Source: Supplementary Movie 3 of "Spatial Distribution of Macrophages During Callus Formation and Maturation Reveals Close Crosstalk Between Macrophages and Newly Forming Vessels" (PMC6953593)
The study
The authors cut a gap in the femur of mice (osteotomy) and use tissue staining and imaging in living mice to map macrophages and vessels during healing.

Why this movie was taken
It is one of four movies from days 2, 3, 4 and 5 after osteotomy; this one is listed as day 4. A thin lens (GRIN microendoscope) fixed in the gap allows repeated two-photon imaging of the same anaesthetised mouse. The mouse is a female heterozygous CX3CR1:GFP reporter: green marks CX3CR1+ (myeloid) cells. Red is Qtracker 655, injected into the blood to label perfused vessels; the paper does not say whether red is shown throughout. Single panel; each frame is an angled maximum intensity projection of a stack taken in about 60 s. The printed clock (h:mm:ss) runs from 0:00:00 to 1:00:03 over 60 frames. Field 250 x 250 µm; scale bar 100 µm.

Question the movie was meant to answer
How are CX3CR1+ cells distributed in the gap at this stage, do they move, and where are they relative to perfused vessels?

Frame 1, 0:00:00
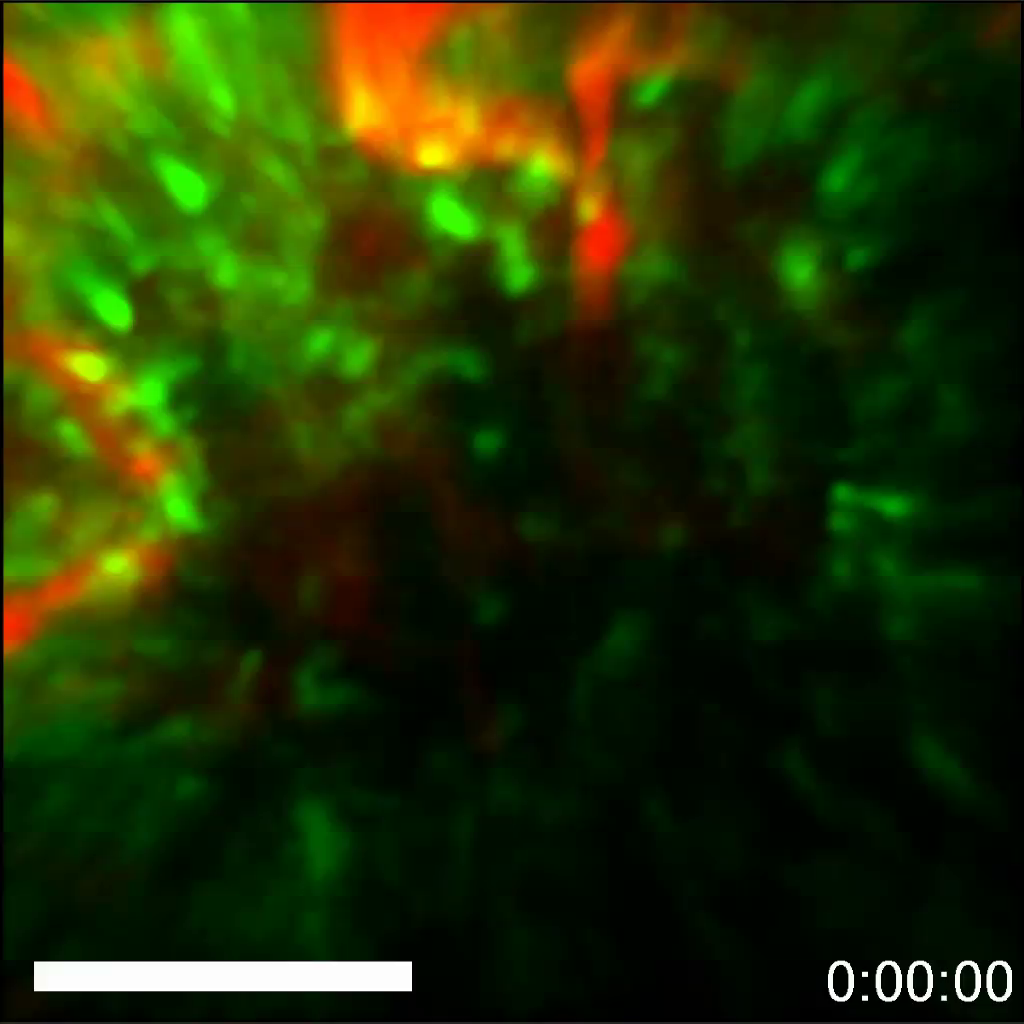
The tissue here is the healing gap of a mouse femur, probably a clot remnant turning into granulation tissue four days after the cut. In such wounds, blood monocytes enter and become macrophages that clear debris and release signals supporting vessel growth, while new vessels bring oxygen and more leukocytes. CX3CR1 is the fractalkine receptor, carried by monocytes and many macrophages, so GFP reports myeloid identity but cannot separate these types or their activation states. The hour of imaging asks whether these cells travel, patrol or stay put, and how they sit relative to vessels.

At the start, the gap is unevenly populated. CX3CR1+ cells, compact or elongated and roughly 10–15 µm long, crowd the side where the Qtracker signal, presumably perfused blood, fills a broad vessel and several thinner segments. Several cells lie against these segments, and some overlap them; in a projection that could mean perivascular, intraluminal or simply at another depth. The opposite side holds sparser, dimmer cells and little vessel signal, suggesting that perfusion and myeloid cells share a territory, although weaker light collection there could exaggerate the contrast. Radial stretching toward the field edge is probably optical, so cell elongation there is poor evidence of polarity. One frame cannot show migration.

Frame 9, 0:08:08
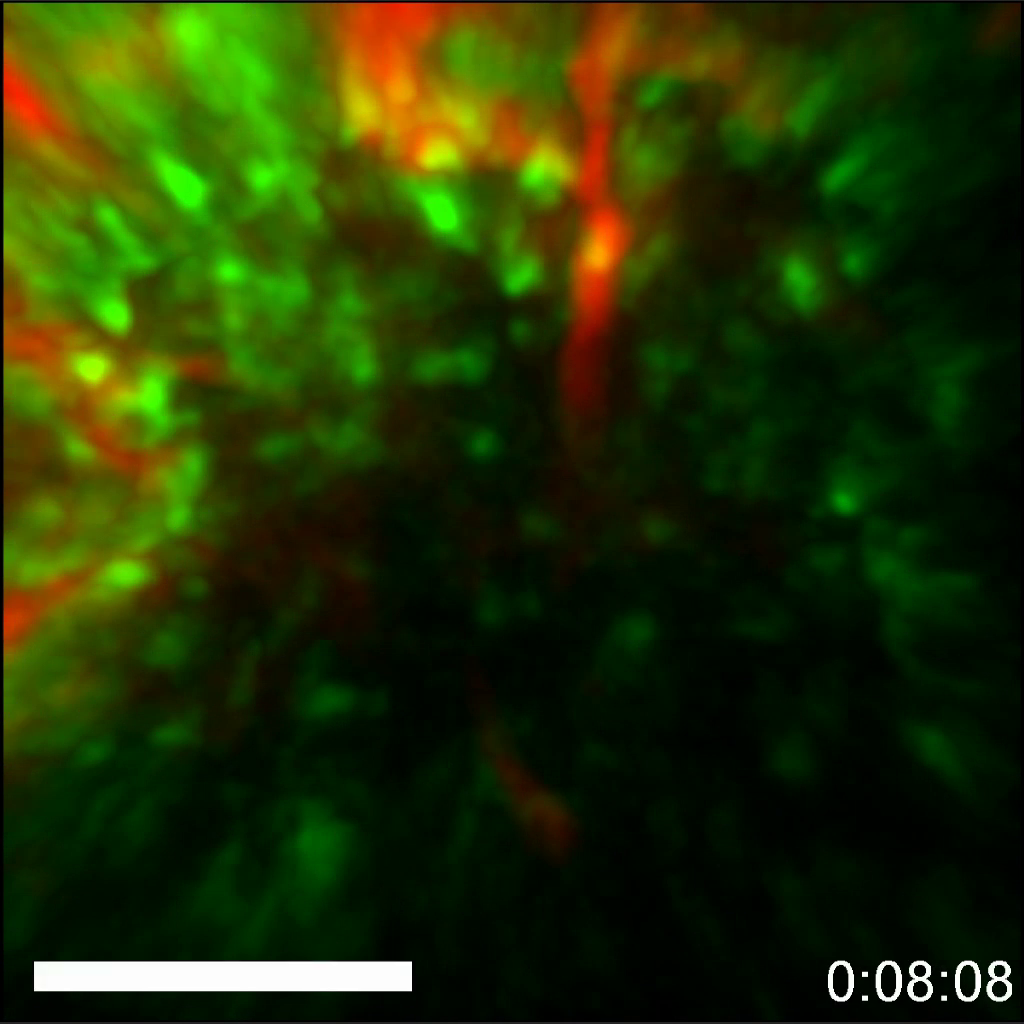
Most CX3CR1+ cells are holding position, probably as tissue-embedded macrophages sampling their surroundings: the brightest ones beneath the broad vessel and near the side vessels shift only a few µm in eight minutes. Some remodel in place. The forked cell far from the main vessels draws into a compact body within about four minutes and then fades to a small spot, through process retraction, departure or loss of depth.

One GFP signal overlapping the narrow vessel slides about 12 µm along it, past a fixed bulge, while neighbouring cells stay put. It covers nearly all of this in six minutes, at about 2 µm/min, then pauses. That suggests crawling on or inside the vessel, slower than the roughly 10 µm/min of monocytes patrolling healthy microvessels but close to the confined crawling reported in lung capillaries holding tumour cells (PMC8485030).

Qtracker reaches about 30 µm farther along that vessel, and another segment emerges deeper in the sparse region, so this side is not avascular. Sprouts grow far more slowly; redistributed flow is possible, but simultaneous dimming of the broad vessel makes a depth shift at least as likely.

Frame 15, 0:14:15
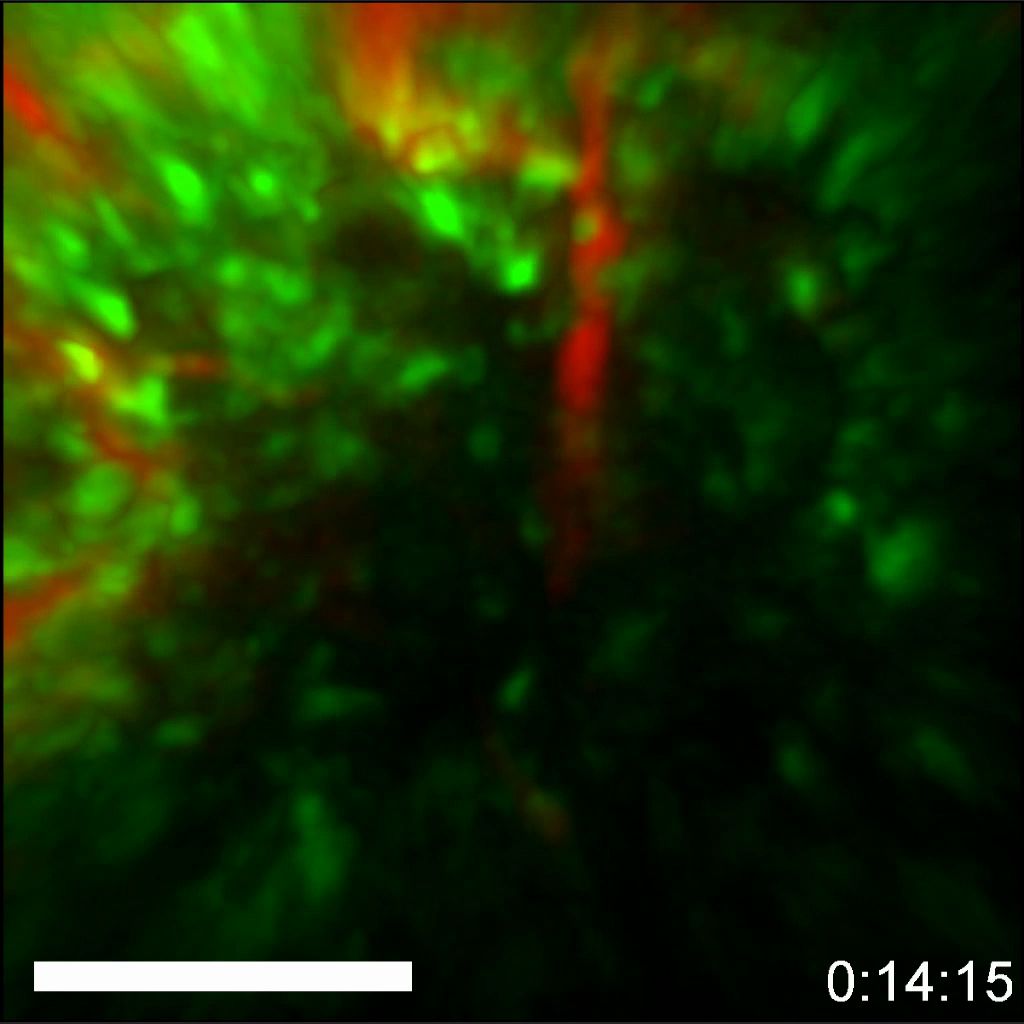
A CX3CR1+ cell continues along the narrow vessel in stop-and-go steps, and it now looks more like a monocyte inside the lumen. It waits near the bulge, then advances roughly 7 µm in about two minutes. Where it sits, Qtracker weakens instead of simply overlapping GFP, as if the cell body displaces labelled plasma; local narrowing or incomplete labelling could look similar. In the latest minute that spot is lost and another appears about 14 µm back, over the bulge, where no GFP body lay a minute earlier. The jump is several times faster than the crawl, so a second cell arriving or coming into depth is likelier than reversal; the first may have been swept on, changed depth or spread toward the flank, where faint GFP remains.

Qtracker extends about 40 µm farther along this vessel, but the distant segment fades meanwhile. Probably the imaged depth is shifting through a vessel; flow redistribution remains possible.

Most CX3CR1+ cells near the broad vessel stay anchored, consistent with resident-like behaviour. In the sparse territory, an elongated cell emerges between the vessel ends, and diffuse GFP at the far flank gathers into a rounded body, perhaps through process retraction or movement into view.

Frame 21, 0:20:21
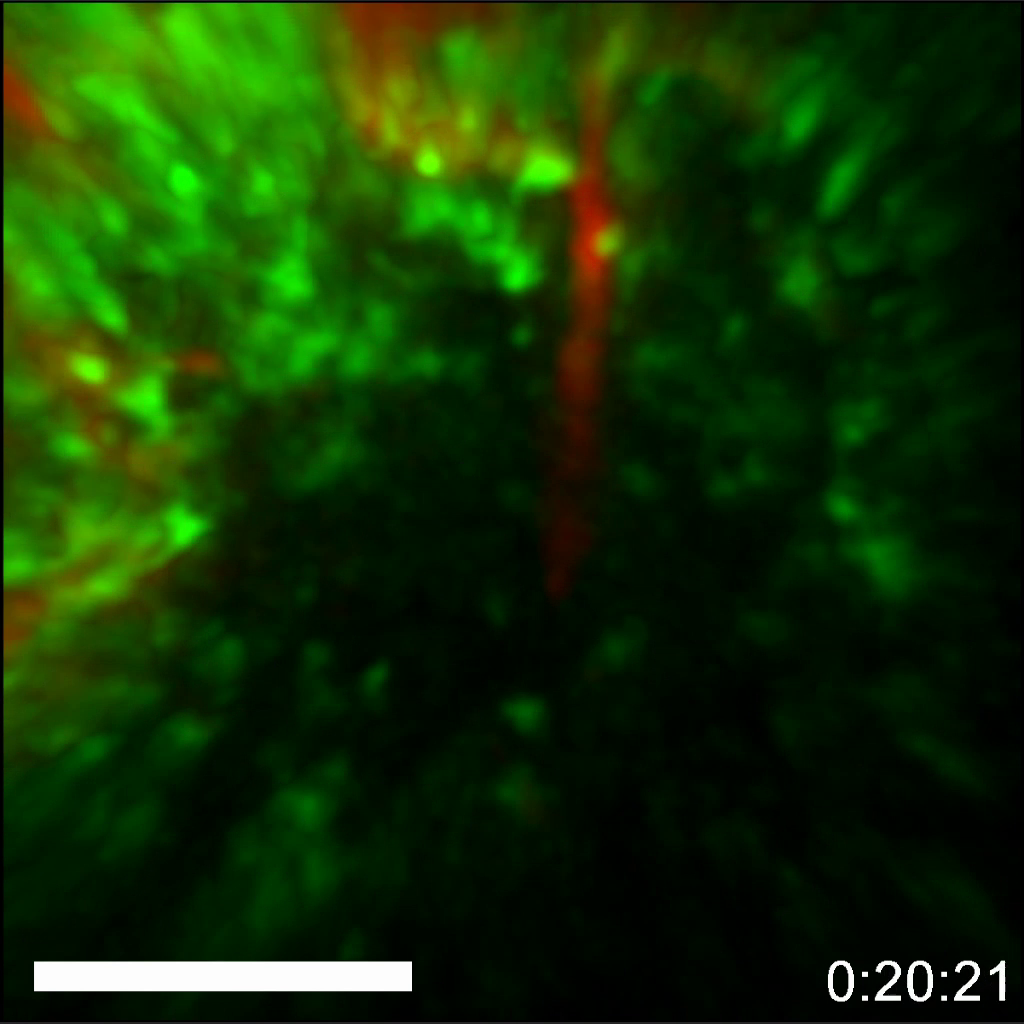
The CX3CR1+ cell now at the narrow vessel's bulge, probably a newcomer rather than the earlier crawler, changes from moving to holding. Within about two minutes it shifts roughly 7 µm from over the lumen to the vessel's flank, then stays there for four minutes. A monocyte arresting on the endothelium, perhaps before crossing it, would behave this way, but so would a perivascular macrophage. This edge position leaves it unclear whether this cell is intraluminal, and says little about where the first one went.

The Qtracker column dims but ends at the same place, which argues against sprout extension. The distant segment has nearly vanished and the broad vessel is fainter, probably from drifting depth or falling tracer level.

Elsewhere, CX3CR1+ cells mostly change in place. The elongated cell between the vessel ends moves about 7 µm, mostly early on, and rounds up. A cell beside the lateral vessels brightens late, while the rounded body on the far flank becomes diffuse again. Such reversals fit process remodelling by settled macrophages, although depth drift could mimic them.

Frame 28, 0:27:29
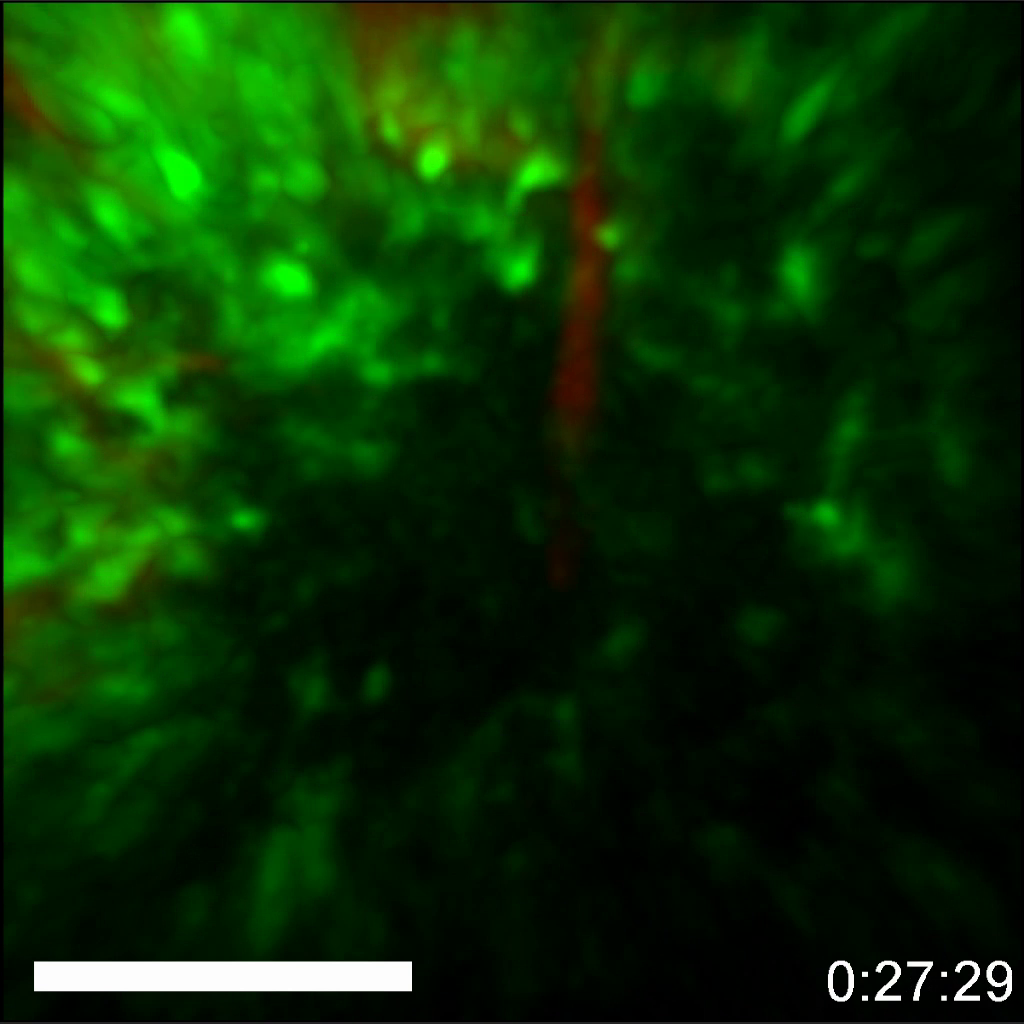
A CX3CR1+ cell at the edge of the lateral vessels makes the clearest relocation so far, moving about 15 µm into the sparse tissue. It holds for the first minute, then extends a bright-tipped process outward. By four minutes the GFP-bright body occupies the place the tip reached and the original position has dimmed; it then creeps only a few µm. Front extension followed by rear retraction fits a macrophage or monocyte-derived cell migrating away from the vessel, probably by actin-driven protrusion, though a shift in depth could hide a body left behind.

The cell on the narrow vessel stays at its flank throughout, favouring firm adhesion or a perivascular position over patrolling; no crossing is visible.

Most other cells remodel in place: one among the crowd rounds up, while the cell between the vessel ends fades late.

The Qtracker column now breaks before its unchanged tip. Falling label or depth drift is likelier than vessel regression, but locally reduced perfusion cannot be excluded.

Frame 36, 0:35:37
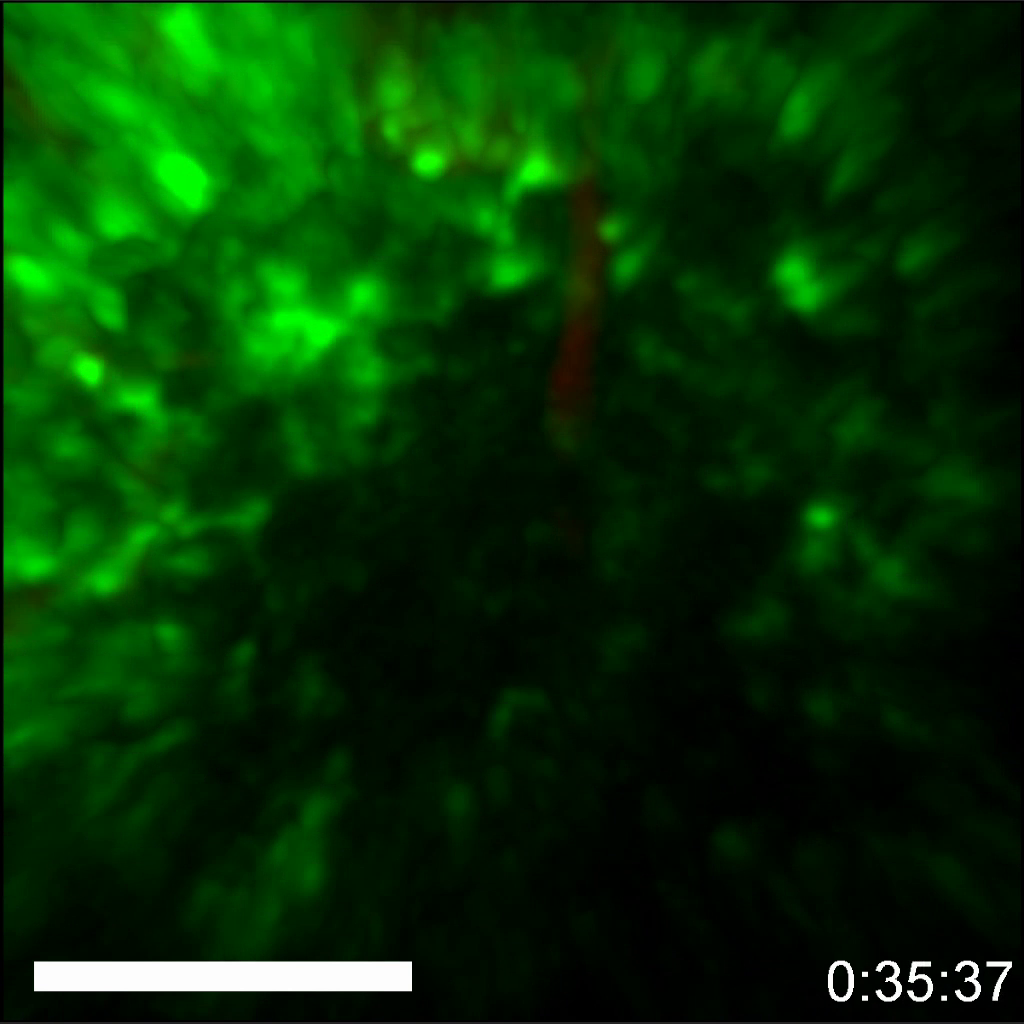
CX3CR1+ cells are now mostly reshaping and making local contacts rather than dispersing. In the crowd beside the lateral vessels, one cell stays round for three minutes, then becomes irregular within about a minute. Its signal merges with a brightening, lobed group just below it, whose brightest part ends roughly 12–15 µm from the original round body. It could be spreading onto neighbours, perhaps around debris or a dying cell, but overlap in depth can mimic contact, and no engulfment is visible.

The cell I described as migrating away from the lateral vessels is linked back toward them by a strand about 25 µm long. The link is continuous in the first minute, thins to a near gap, then re-forms at the end, while the tip hardly moves and finally forks. The earlier "relocation" may therefore have been process extension rather than whole-cell departure, although the link comes and goes.

The narrow vessel's flank cell still holds, supporting stable adhesion or perivascular residence. Qtracker fades in step in all vessels while overall GFP is unchanged, making a field-wide loss of tracer signal likelier than local regression or depth drift.

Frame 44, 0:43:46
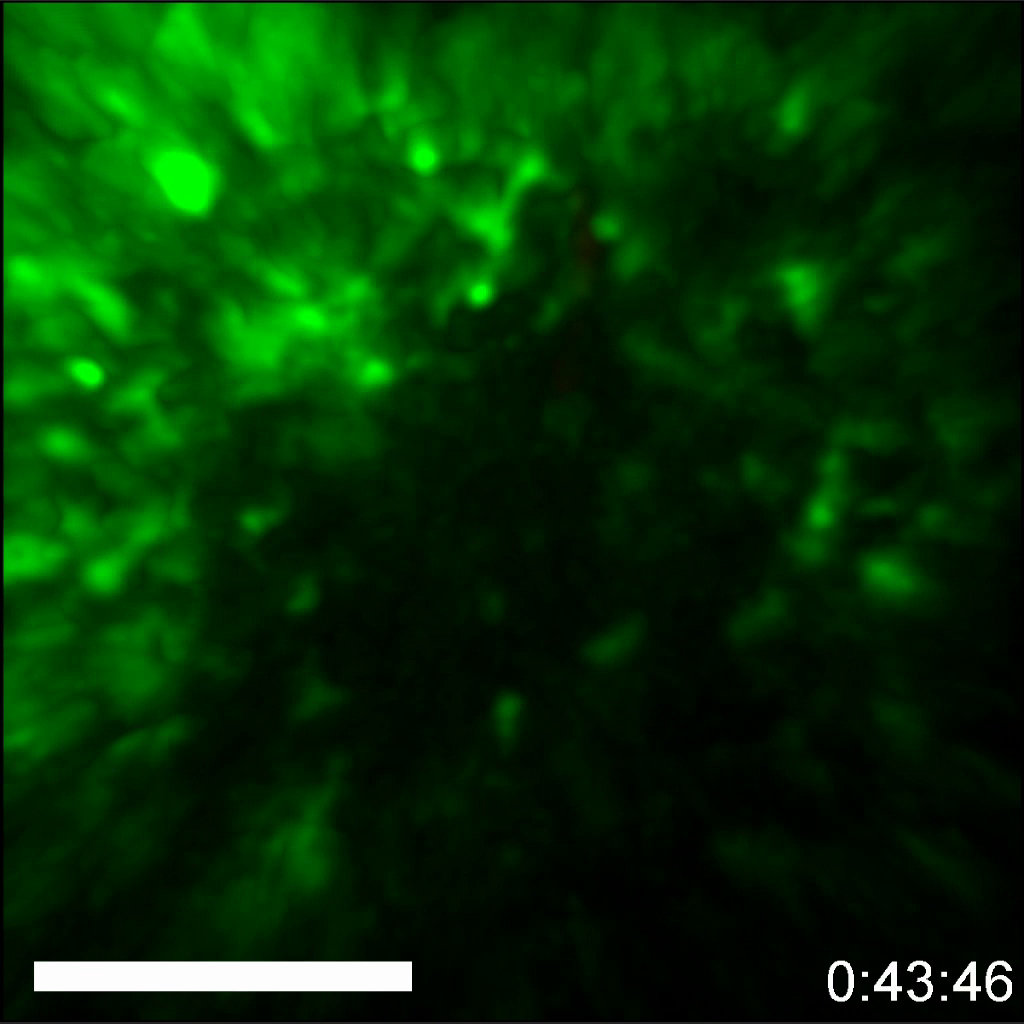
CX3CR1+ cells below the broad vessel are extending and linking up while their neighbours stay anchored. Two separate GFP bodies join within about three minutes into a continuous strand. Its free end moves roughly 10 µm into the sparser tissue, rounds into a bright bead by four minutes, then holds. This could be one macrophage protruding and shifting its body forward, or two cells touching. The burst-then-pause pattern suggests local probing rather than sustained migration. A fainter GFP process, up to about 40 µm long, also arcs from the crowd's edge toward the narrow vessel and persists.

Near the lateral vessels, the strand thins and breaks, apart from brief faint links, while GFP gathers at its outer end into a two-lobed body that brightens, then dims and becomes compact. This partly restores the relocation I had doubted, with the strand as a late-retracting tail, though a separate cell at the tip would look the same.

The lobed cluster stays together but grows more diffuse, with no sign of engulfment. Across the gap, a hooked cell becomes more compact.

Qtracker has almost vanished, yet the narrow vessel's flank cell still holds its place. That favours loss of tracer signal over depth drift, and perfusion can no longer be judged.

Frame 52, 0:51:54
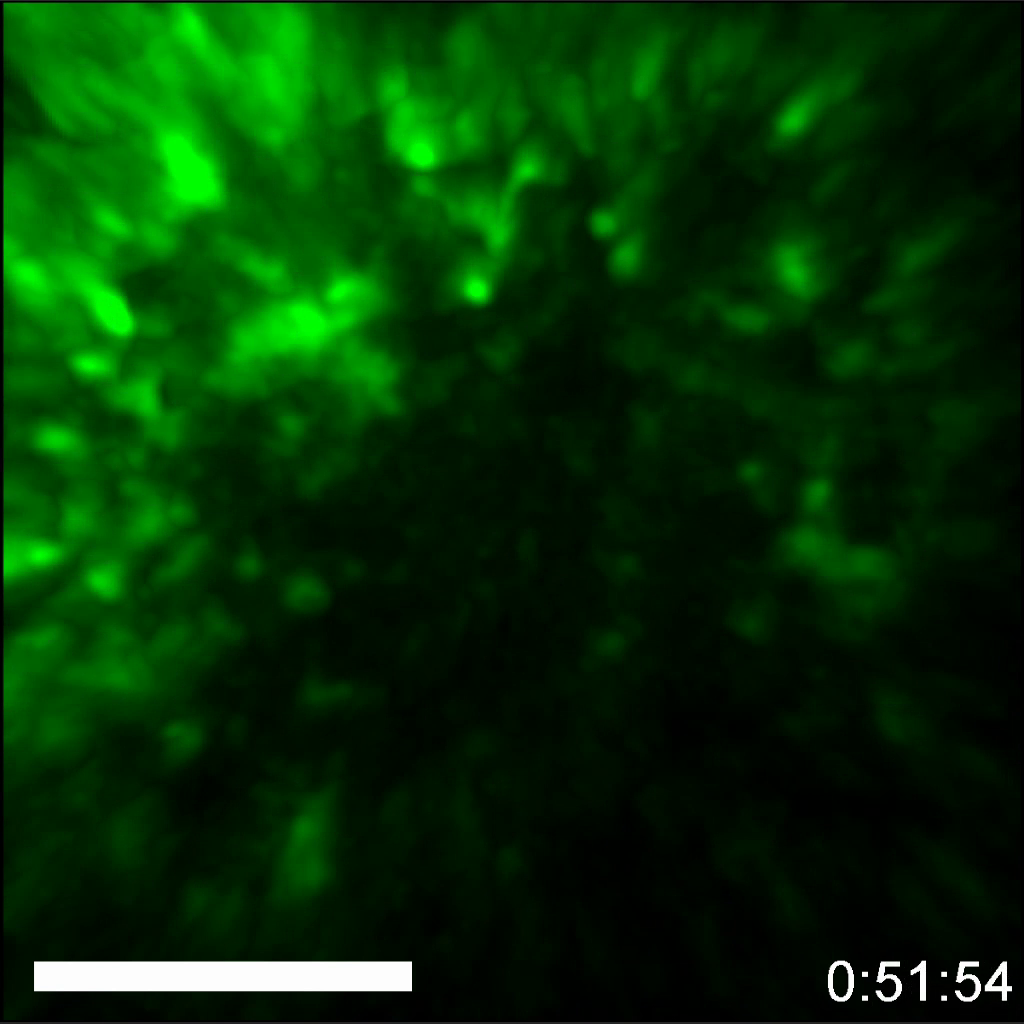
CX3CR1+ cells are still remodelling more than they travel. In the crowd, the largest and brightest cell stays rounded for about five minutes, then narrows and tapers within three while its centre barely shifts. This fits a macrophage polarising in place by cytoskeletal rearrangement, although two cells stacked in depth could separate in the same way. In the lobed group, the distinct bead at the margin blurs into its neighbours after about four minutes, and the brightest signal then gathers into an oblong mass. The cells could be repacking or deepening contact; neither engulfment nor fusion is resolved.

Below the broad vessel, the strand's bead holds position, supporting local probing followed by anchoring. The narrow vessel's flank cell also stays. A dimmer neighbour about 10 µm away, present there since the start, sharpens, so this is not an arrival; it probably gathers its processes or shifts slightly in depth.

In the sparse territory, an elongated cell shrinks to a spot within three minutes and later disappears, by retraction, departure or depth change. Qtracker is no longer discernible, so these positions relate to remembered vessel paths, not demonstrated current flow.

